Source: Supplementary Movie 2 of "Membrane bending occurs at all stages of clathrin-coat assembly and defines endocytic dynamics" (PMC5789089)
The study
The authors use polarized total internal reflection fluorescence microscopy (pol-TIRF), checked against electron and atomic force microscopy, to follow membrane shape during clathrin-mediated endocytosis in living human SK-MEL-2 cells.

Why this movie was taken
It is a close-up of one tracked endocytic site, the source of a kymograph in the paper. The cells are gene-edited to express clathrin light chain-mTurquoise2 and dynamin2-eGFP, and the membrane is labelled with the dye DiI. Three panels show the same area: left, clathrin (Tq2); middle, dynamin (GFP); right, P/S, the ratio of DiI images under p- and s-polarized light, brighter where more membrane is vertical rather than parallel to the coverslip. According to the description, a green line marks the tracked position. Acquisition is 0.44 Hz (about 2.3 s per frame); the printed clock runs from 01:12 to 03:00. No scale bar; camera pixels are stated as 133 nm. No drug or other perturbation is described.

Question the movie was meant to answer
At a single endocytic site, how do the clathrin, dynamin and P/S signals change over time relative to one another?

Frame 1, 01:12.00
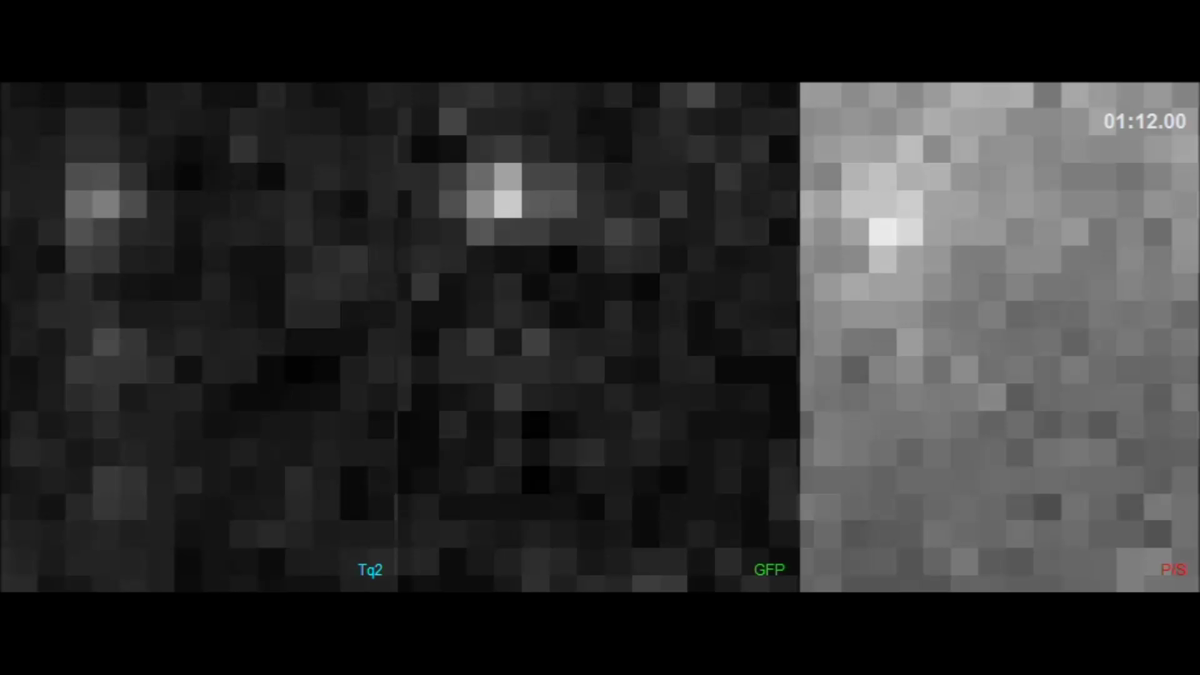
Clathrin-mediated endocytosis turns a patch of plasma membrane into a cargo-carrying vesicle of roughly 100 nm. Adaptors recruit clathrin triskelia, which assemble into a lattice on the cytoplasmic face. The membrane beneath bends into a dome and then a necked pit, and dynamin, a GTPase that assembles around the neck, cuts it. From other work, dynamin usually peaks just before scission, and clathrin is then lost as the vesicle moves inward and uncoats. What is less settled is when the membrane bends: as clathrin arrives, or after a flat lattice has formed. P/S addresses this because DiI lies along the membrane, so a pit's steep walls raise the ratio. A pit is smaller than the diffraction limit, so its shape is inferred from signal rather than seen.

Already, one site near the edge of this small patch of ventral membrane carries a modest clathrin coat, a strong dynamin focus and raised P/S, coinciding to within about a pixel. This site is therefore probably a curved, late-stage pit, though one frame cannot show whether scission is near. Most of the remaining membrane has little clathrin or dynamin above noise, and its P/S is lower and gently graded, consistent with flatter membrane. No green line marks a tracked site yet.

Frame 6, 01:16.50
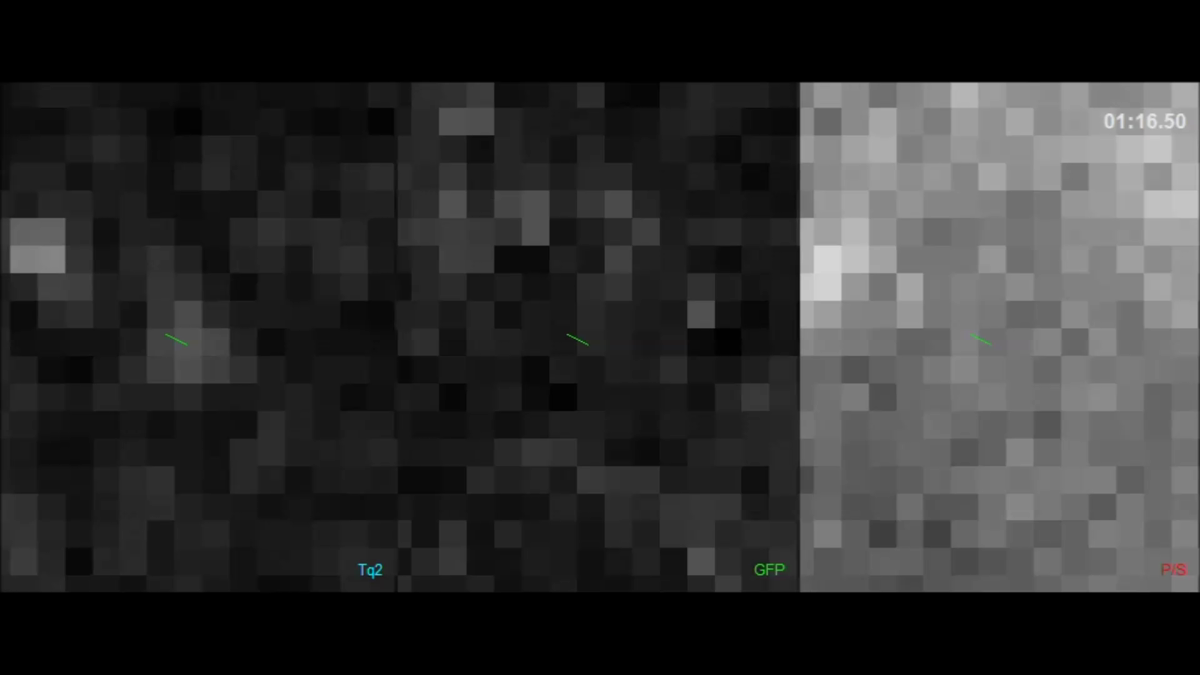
A new clathrin-coated site is probably being initiated at the point where the tracked line appears: a small, dim clathrin patch stands just above background there at 01:14.25 and is slightly stronger beside the line at 01:16.50. Adaptors and the first triskelia are presumably anchoring a young lattice. This patch has no distinguishable dynamin, and its P/S matches the surrounding membrane, so any bending is still too slight to register. That fits early assembly on near-flat membrane, but so small a coat might not produce detectable P/S even if curved.

The older site keeps a somewhat weaker dynamin focus at 01:14.25 and loses it by 01:16.50, leaving scattered signal near noise, while a clathrin spot and raised P/S remain together at the edge. If these belong to the same site, dynamin left before the coat. Scission with the vesicle still close to the membrane could explain this, as could dynamin release without scission. The spot's position has shifted within the crop, so its identity is uncertain.

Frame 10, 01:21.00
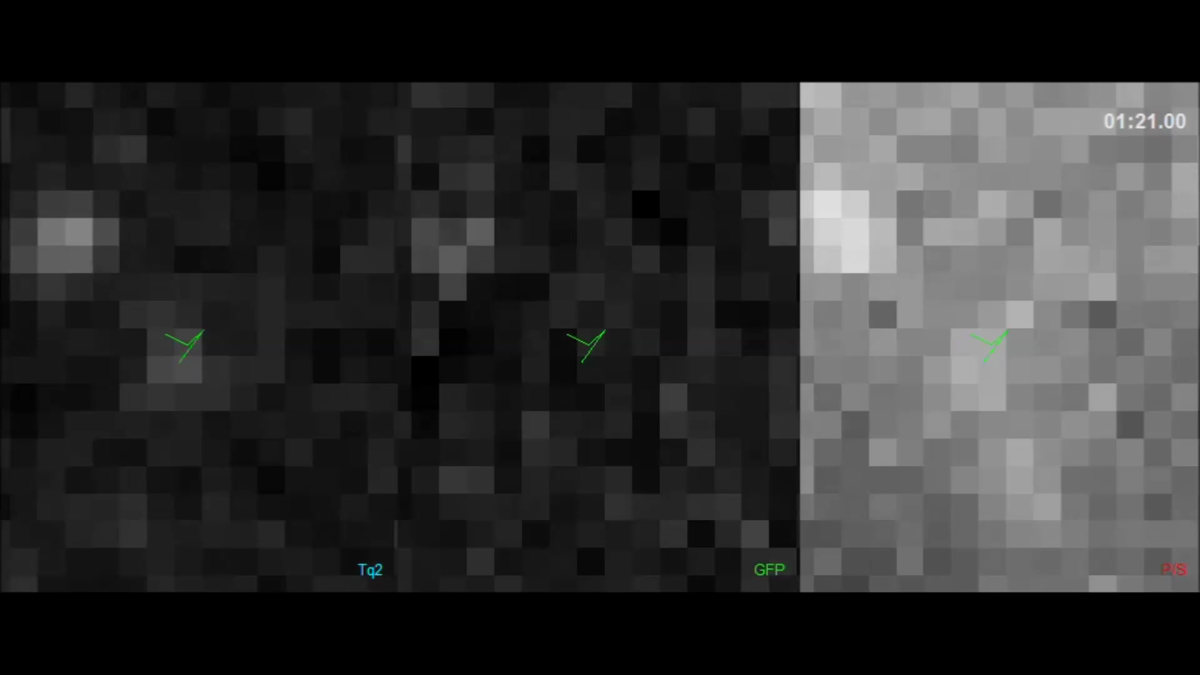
The new clathrin site is still in a tentative, early phase. Its dim coat nearly disappears into noise in one frame and is back at 01:21.00, within about a pixel of where it started. A lattice of few triskelia would sit near the detection limit, so this is more likely noise than disassembly and regrowth, and the track's zigzag probably reflects uncertain localization. Dynamin remains absent. P/S is now slightly raised over the coat, possibly the first bending, but a similar patch nearby has no clear clathrin, so one frame cannot establish curvature.

The older site keeps its clathrin and a high P/S that now covers a few more pixels, with a faint dynamin cluster overlapping them. A coat and steep membrane persisting several seconds after the strong dynamin focus faded weakens the idea of completed scission. Dynamin may have partly released from an unsevered pit, though a lingering vesicle or a neighbouring pit remains possible.

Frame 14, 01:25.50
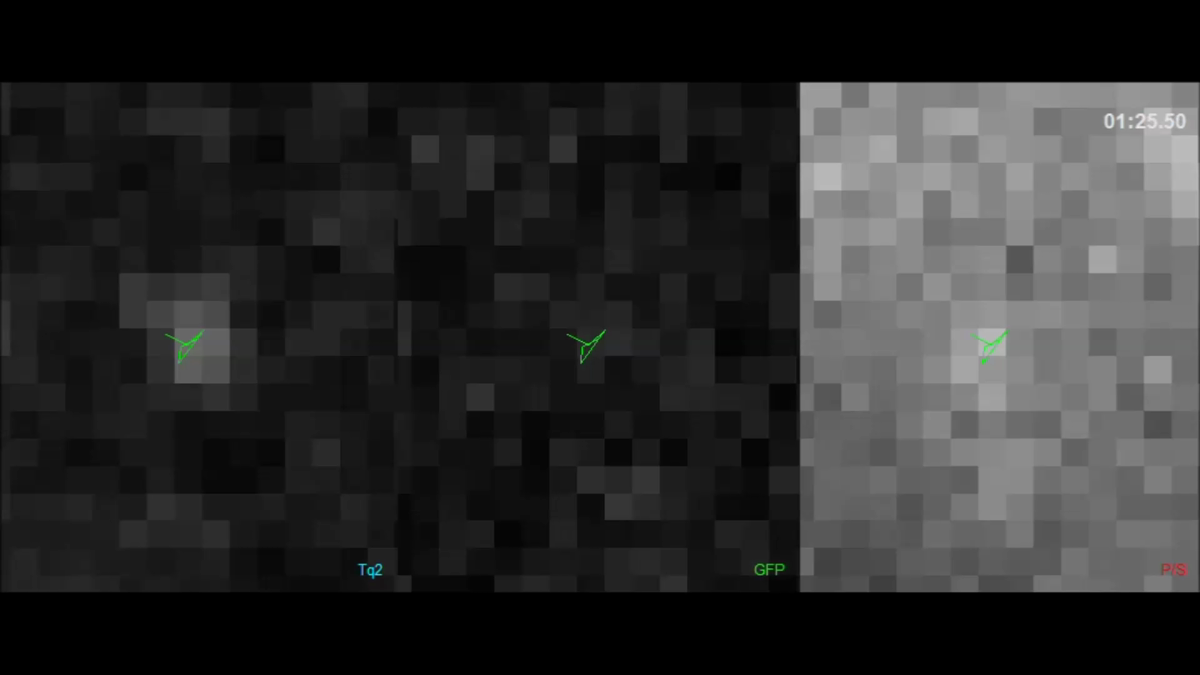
The tracked site is now adding clathrin, and its membrane has probably begun to bend while the coat is still small. The clathrin patch strengthens through 01:23.25 and stands clearly above background at 01:25.50, so the lattice is probably growing by recruiting more triskelia. P/S is raised within about a pixel of it in all three frames, which makes early curvature more credible than the earlier single frame did. The rise is still modest and uneven. Dynamin remains at noise, as expected before a narrow neck forms.

The older site finishes: its clathrin dims at 01:23.25 while P/S is still high, then both fall to near background by 01:25.50, with no distinct dynamin left. This near-joint loss favours scission followed by inward departure and uncoating, so the earlier doubt about scission applies at most to the first dynamin drop. Flattening of an aborted pit or movement out of the crop remains possible.

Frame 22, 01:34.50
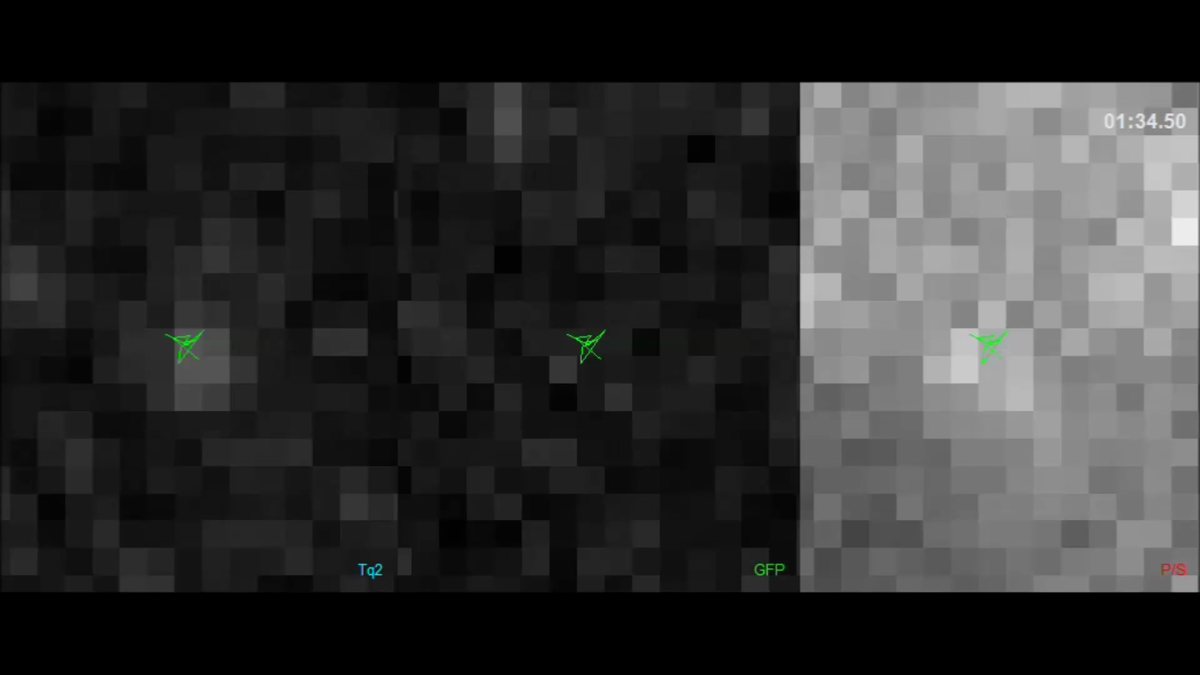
The tracked site is holding a small clathrin coat over membrane that now looks persistently bent, without yet gathering dynamin. Clathrin stays within about a pixel of the track in every frame, but it dims at 01:27.75, partly recovers, and at 01:34.50 is no brighter than at 01:25.50. The growth I inferred earlier was therefore not sustained, and the coat may be pausing or exchanging triskelia with little net gain, although slow growth could hide in the noise.

P/S remains raised beside the coat throughout. By 01:34.50 it is stronger over a few adjoining pixels, but the surrounding membrane also reads higher, so only part of that rise may be local. Its persistence supports some curvature while the coat is still dim, perhaps a shallow dome, and argues against bending waiting for a much larger flat lattice here. Faint dynamin pixels near the site do not exceed flicker elsewhere, giving no evidence of a dynamin-bound neck.

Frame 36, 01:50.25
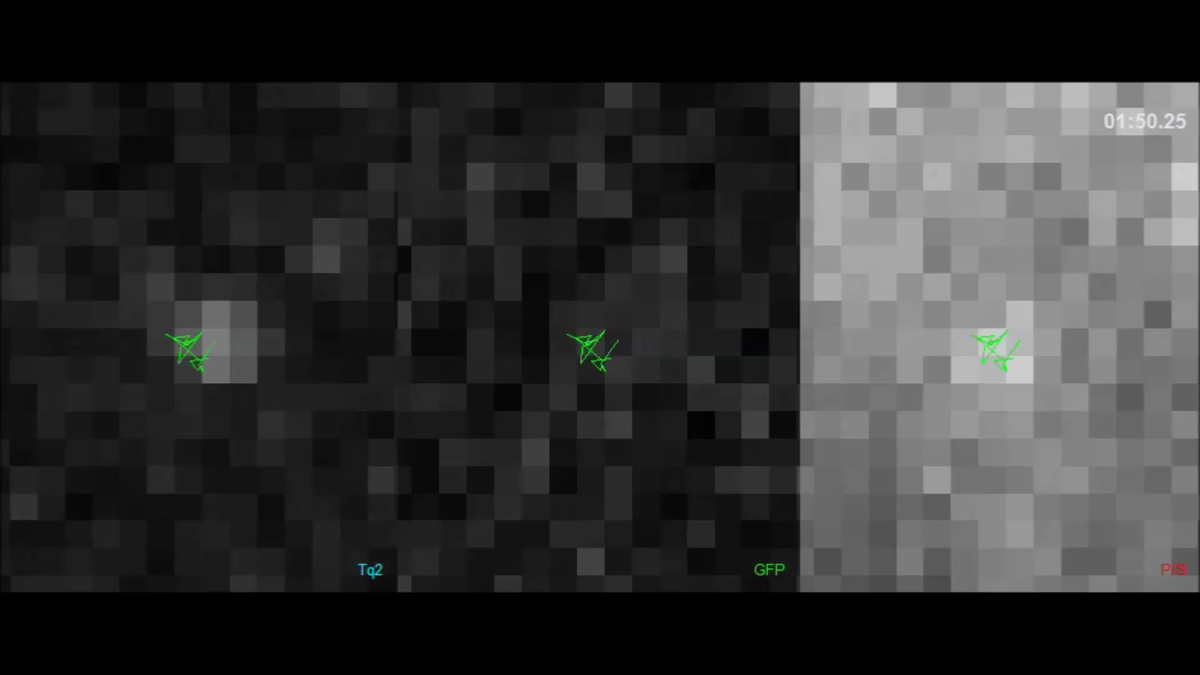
The tracked site is a small, slowly maturing pit that probably bends a little further while its coat holds nearly steady, and dynamin begins to visit it. P/S over the site nearly merges with its surroundings at 01:36.75, then stands out about one and a half times as strongly as before from 01:39.00 to 01:45.75 and stays locally raised to the end, as a deepening dome would. Clathrin meanwhile fluctuates around its previous level until 01:48.00 and reaches its brightest level so far only at 01:50.25, when P/S does not rise with it. Triskelia may now be adding to the lattice, but one bright frame could be another fluctuation. The accompanying shift of about a pixel is within the site's usual wander.

A weak dynamin cluster overlaps the coat at 01:39.00, fades by 01:43.50, returns slightly more clearly at 01:45.75 and is dimmer at 01:48.00. Such clusters are rare elsewhere in the crop, so a few dynamin molecules probably bound and left twice. In other cells, dynamin flickers at low level on coated pits before its final burst (PMC3323523). Neither visit lasts, so there is no sign of a stable neck collar.

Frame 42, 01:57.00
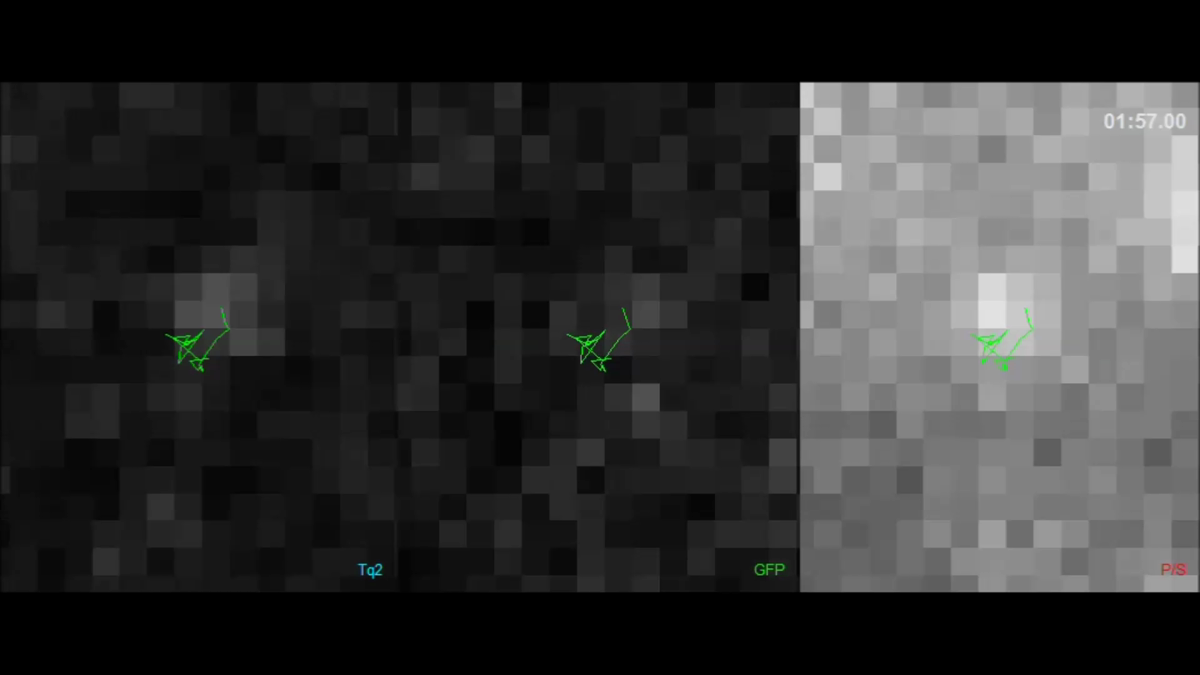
The tracked pit keeps its bend while its clathrin fluctuates, so curvature is being maintained rather than clearly deepened. P/S over the site, only modestly above the surrounding membrane at 01:50.25, becomes more concentrated at 01:52.50 and 01:54.75 and is a distinct local peak at 01:57.00, but it stands out no more than it already did at 01:45.75. Steep walls persisting on a dome would produce this.

Clathrin stays distinct through 01:54.75, then dims and spreads at 01:57.00. Averaged over these time points it is about a quarter brighter than on the plateau before 01:50, so some triskelia have probably joined the lattice, even though the brightening in the last note did not continue. With P/S still high, the one-frame dimming is not evidence of uncoating. Coat and P/S peak move together by about a pixel and remain roughly a pixel apart, so they probably mark one site.

A weak dynamin cluster lies beside the coat at 01:57.00, but an isolated pixel nearby is as bright, so a dynamin-bound neck is still not established.

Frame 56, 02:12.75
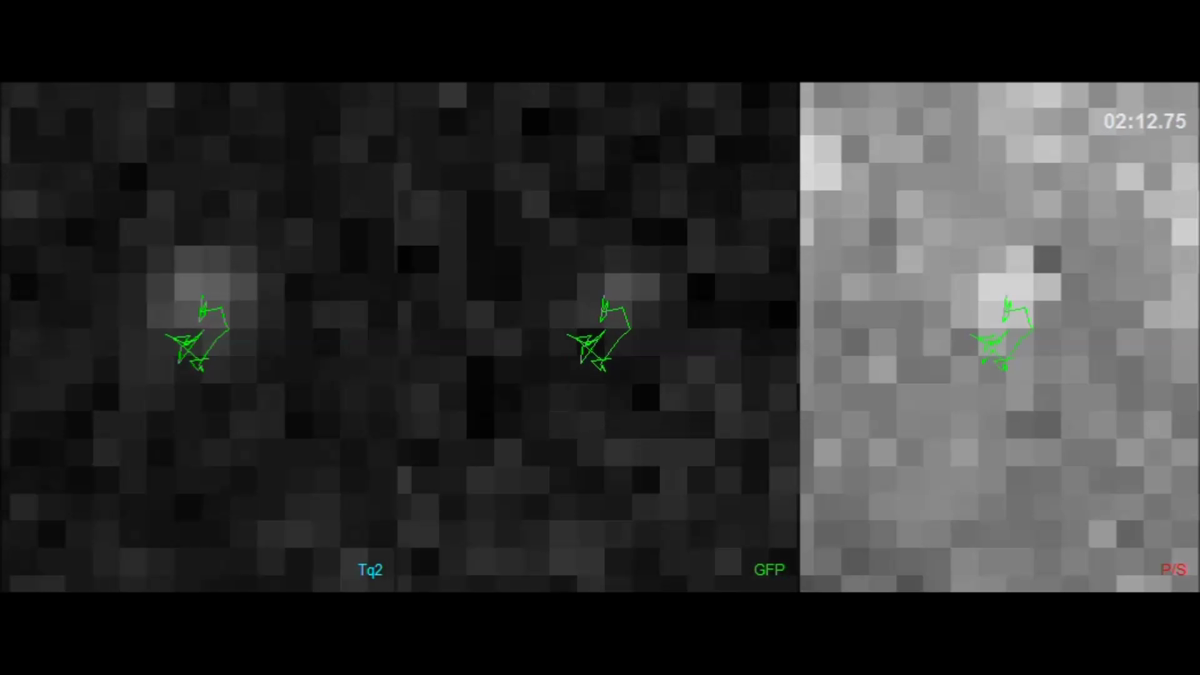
The tracked pit probably reaches its strongest bend midway through this interval and then presents less vertical membrane while its coat stays in place. P/S climbs beyond its earlier level at 01:59.25 and, despite a softer frame at 02:01.50, is strongest and broadest at 02:06.00, as steep walls taking up more of the membrane would produce. Clathrin is also brighter from 01:59.25 to 02:06.00 than at 01:57.00, so some triskelia were probably added while the membrane bent, and curving of a fixed lattice alone is unlikely.

P/S then falls at each time point after 02:06.00 and by 02:12.75 stands out only about 60% as strongly, though still as a distinct local peak. Clathrin dims to 02:10.50 and partly recovers at 02:12.75. The retained coat argues against scission and uncoating. Partial relaxation of the dome would explain the P/S fall, and a change in its height above the coverslip or in the neighbouring membrane could contribute.

Dynamin is weak until a faint cluster overlaps the coat's edge at 02:10.50 and 02:12.75. Early binding is plausible, with bending well ahead of it, but this needs to persist.

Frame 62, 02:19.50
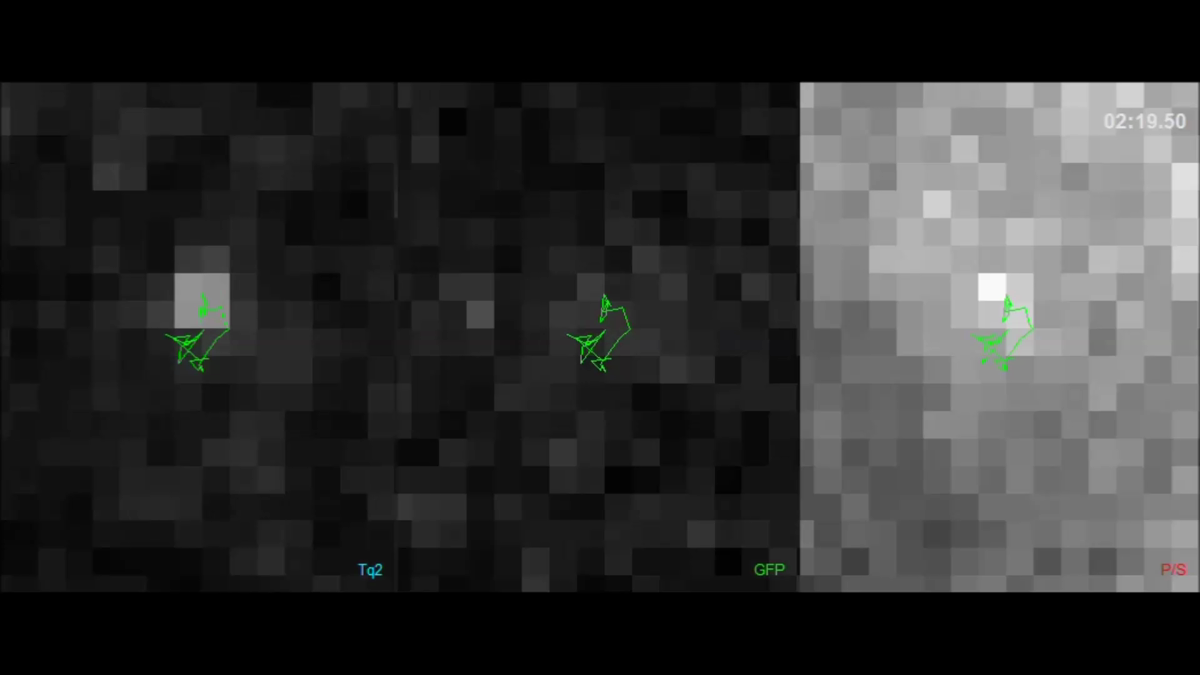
The tracked pit is adding clathrin while its membrane stays bent, and dynamin is probably visiting without yet forming a lasting collar. The coat strengthens over these time points and at 02:19.50 is about the brightest and most compact of this stretch, so net recruitment of triskelia late in the site's life is now better supported. That further weakens the idea of a fixed lattice simply being curved.

Dynamin stays weak at 02:15.00, forms a much clearer cluster over the coat at 02:17.25, then falls back to its weak level at 02:19.50. Its overlap with the coat suggests real, transient binding, but the possible neck assembly of the last note has not become a stable collar. With clathrin and P/S both still present, its decline does not indicate scission.

P/S continues to fall and at 02:15.00 and 02:17.25 stands out only about half as strongly as at 02:06.00, so the coat gains clathrin while the vertical-membrane signal is reduced. P/S then peaks sharply at 02:19.50. Because that peak is mostly one pixel and nearby membrane also reads higher, it supports persistent curvature more than a sudden deepening.

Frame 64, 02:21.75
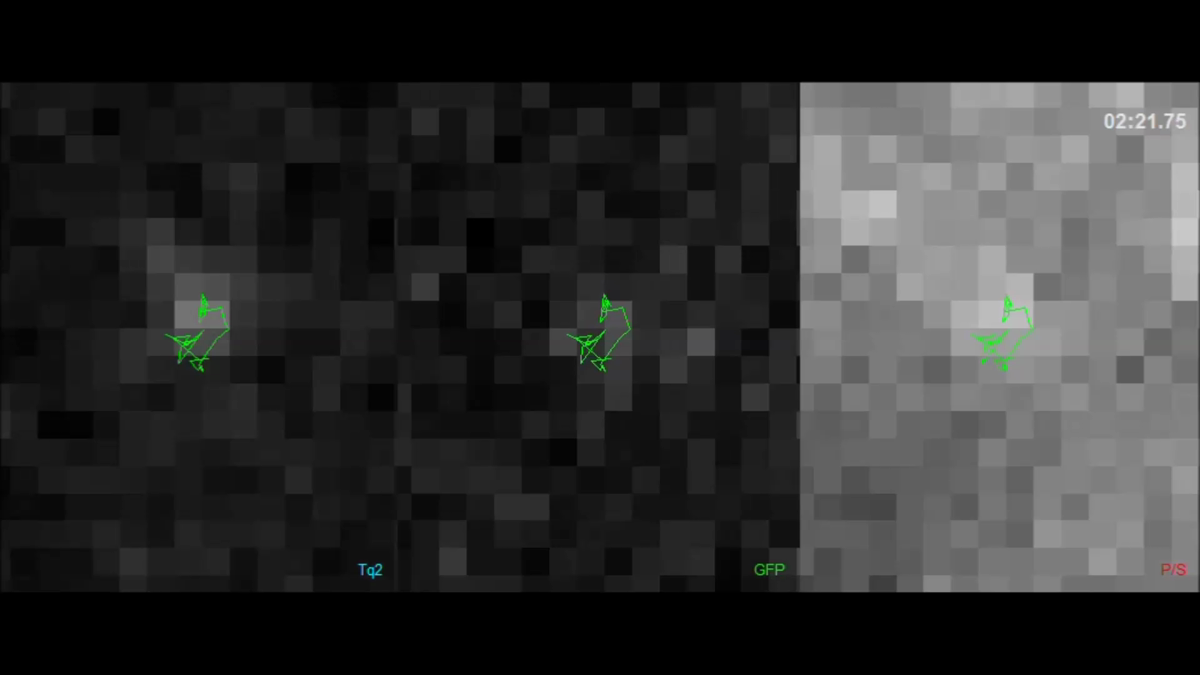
The tracked pit keeps its coat and curved membrane, with no sign that it has been cut free. P/S loses its sharp one-pixel peak, yet a patch of several pixels over the site stays above the surrounding membrane, which itself reads lower than a frame ago. That fits a persistently bent bud and supports treating the earlier peak largely as noise.

Clathrin dims clearly and spreads toward neighbouring pixels, so the late coat growth suggested in the last note is not sustained here. Uncoating could begin this way, but the site has dimmed and recovered within a frame or two before. With steep membrane still present, a fluctuation in the coat signal or a slight change in its height above the coverslip is at least as likely.

Dynamin forms a loose, weak cluster beside the coat, above the flicker elsewhere but without a compact focus. A little dynamin is probably exchanging on the pit, while a neck collar is still not established.

